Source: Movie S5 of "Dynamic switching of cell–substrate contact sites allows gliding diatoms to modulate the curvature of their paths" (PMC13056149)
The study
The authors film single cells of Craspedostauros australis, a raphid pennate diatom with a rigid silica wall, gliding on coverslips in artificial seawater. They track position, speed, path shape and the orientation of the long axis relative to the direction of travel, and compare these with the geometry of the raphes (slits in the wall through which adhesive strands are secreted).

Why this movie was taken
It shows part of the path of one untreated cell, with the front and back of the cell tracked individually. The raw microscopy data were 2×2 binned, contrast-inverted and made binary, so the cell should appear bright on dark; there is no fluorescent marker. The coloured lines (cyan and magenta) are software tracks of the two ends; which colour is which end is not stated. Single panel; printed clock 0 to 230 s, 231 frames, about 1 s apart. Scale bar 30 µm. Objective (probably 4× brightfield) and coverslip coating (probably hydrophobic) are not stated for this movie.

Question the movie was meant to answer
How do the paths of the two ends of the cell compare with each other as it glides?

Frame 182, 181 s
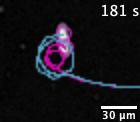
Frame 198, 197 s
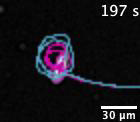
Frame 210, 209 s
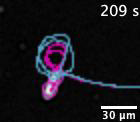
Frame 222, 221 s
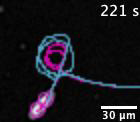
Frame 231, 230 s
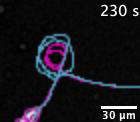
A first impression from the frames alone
Spinning gives way to gliding within seconds, with the same end leading. Seen: after about 600° of pivoting the cell leaves at about 186 s, with its axis near its travel direction, speed back near 2 µm/s and the rear falling into the front's path, without reversal. Inference: one rigid cell has two motility modes, and a fixed raphe shape cannot alone choose between them. Regained rear contact is the simplest switch, but loss of an off-axis front pull is possible. The cell had passed a similar orientation near 115 s on the first lap without leaving, so orientation alone is not the trigger.

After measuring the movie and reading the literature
Gliding diatom stops pivoting and glides off straight
After about 1.7 turns of pivoting around its front half, one rigid diatom switches within roughly 5 seconds to straight gliding with the same end in front; the paper already explains such switches by the lifted half of the cell touching down again, though contact was not imaged in this cell.

What cannot be tested first: this movie carries no contact signal, so the cause of the switch in this cell is inferred. The counts are small: one exit here, one matching exit in another cell (1 of 5 movies opened).

The observation is real. A cell-shaped capsule fitted independently of the drawn tracks shows about 606° of pivoting from 65 to 186 s at roughly 5 °/s, around a point some 8 µm ahead of the centre: the front creeps along the axis at 0.6-0.7 µm/s while the rear sweeps at about 1.5. From 182 to 188 s turning falls from 4.4 to 1.0 °/s, axial speed rises from 0.60 to 1.58 µm/s and the axis comes within 5° of the travel direction. The half-change times, 184-185 and 186-187 s, hold across smoothing settings, although lightly smoothed traces recross until about 195 s, so which changes first is unresolved. Speed reaches 2.0 µm/s near 196 s and later dips. The same end leads throughout.

Pose is not the trigger. On the first lap the cell had the same orientation within a few micrometres of the same place while turning at 6.2 °/s, and did not leave. It also nearly stopped turning at 87-91 s without leaving.

The likely cause is touchdown of the rear. In Movie S7, with contact imaging, rear contrast sits at 14-16 while lifted and jumps to 35 in one frame; residual slow turning stops and steady translation starts at that frame, contacting end first. Earlier that cell had paused with its axis within about 1° of the landing axis, 2-3 µm away, rear lifted, and stayed. Against a simple story: S7's fast turning had ended about 20 s (nominal clock) before touchdown, and Movie S4 straightens gradually in a spiral, so exits are not always abrupt. Movie S6 makes the contact change with the trailing half attached.

The source paper already makes this its central claim. It describes abrupt changes both ways, cites Movie S5 for the spinning rear, shows straightening on regained contact, and plots a straight-loop-straight path coloured by contact number in Fig. S7. That fixed raphe shape alone cannot choose the path is the paper's starting puzzle. PMC11962607 separately defines Glide and Pivot states in five other diatoms.

Verdict: confirmed observation; mechanism sound but published, and inferred for this cell. What remains is measurement detail, for one or two cells, of low interest.

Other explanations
1. Active zone moves from the curved tip of one raphe branch to a straighter stretch, rear still up: about 10%. For: the paper allows this for moderate curvature changes, and S4 shows gradual straightening. Against: this change is large and abrupt. Not testable in S5.
2. Loss of an off-axis front pull, rear still up (first reader's alternative): about 4%. For: turning can pause with the rear up (S7) or nearly pause (S5, 87-91 s). Against: neither pause launched the cell, and here the front speeds up from about 0.7 to 1.5-1.9 µm/s.
3. Tracking, drift or splice artefact: about 1%. Against: no cut at the exit in frame differences, background specks fixed by eye, result stable to smoothing.
4. Debris or a substrate patch holding the front: no obstacle visible; not excluded.

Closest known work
PMC13056149 (opened; the source): same species, same loop-then-straight event with contact imaging and the same explanation. Left over: only the numbers for S5's own exit and the two pose comparisons.
PMC11962607 (opened, passages): five other benthic diatoms, states Glide, Reverse, Pivot, Stop separated by axial and rotational speed, with transitions; pivots ascribed to partial adhesion. Differs: pivots about the trailing end, no contact imaging in the passages read.
PMC11420354 (opened, passages): C. australis myosins and varied trajectories; no pivot exit in the passages read.

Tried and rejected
'Rotation stopped about 17 s before touchdown in S7' came from a coarse angle fit and failed a finer measurement: only fast turning had stopped. First kinematics run gave undefined values from an unwrapping error (redone in 19). First S7 tracker misread the scale bar and lost the axis (redone in 34, 37). Detecting rear lift in S5 from length or defocus was not attempted: expected foreshortening is sub-pixel and overlays cover the cell. Cut or repeated frame at the exit rejected. Searches 30 and 31 found nothing closer.

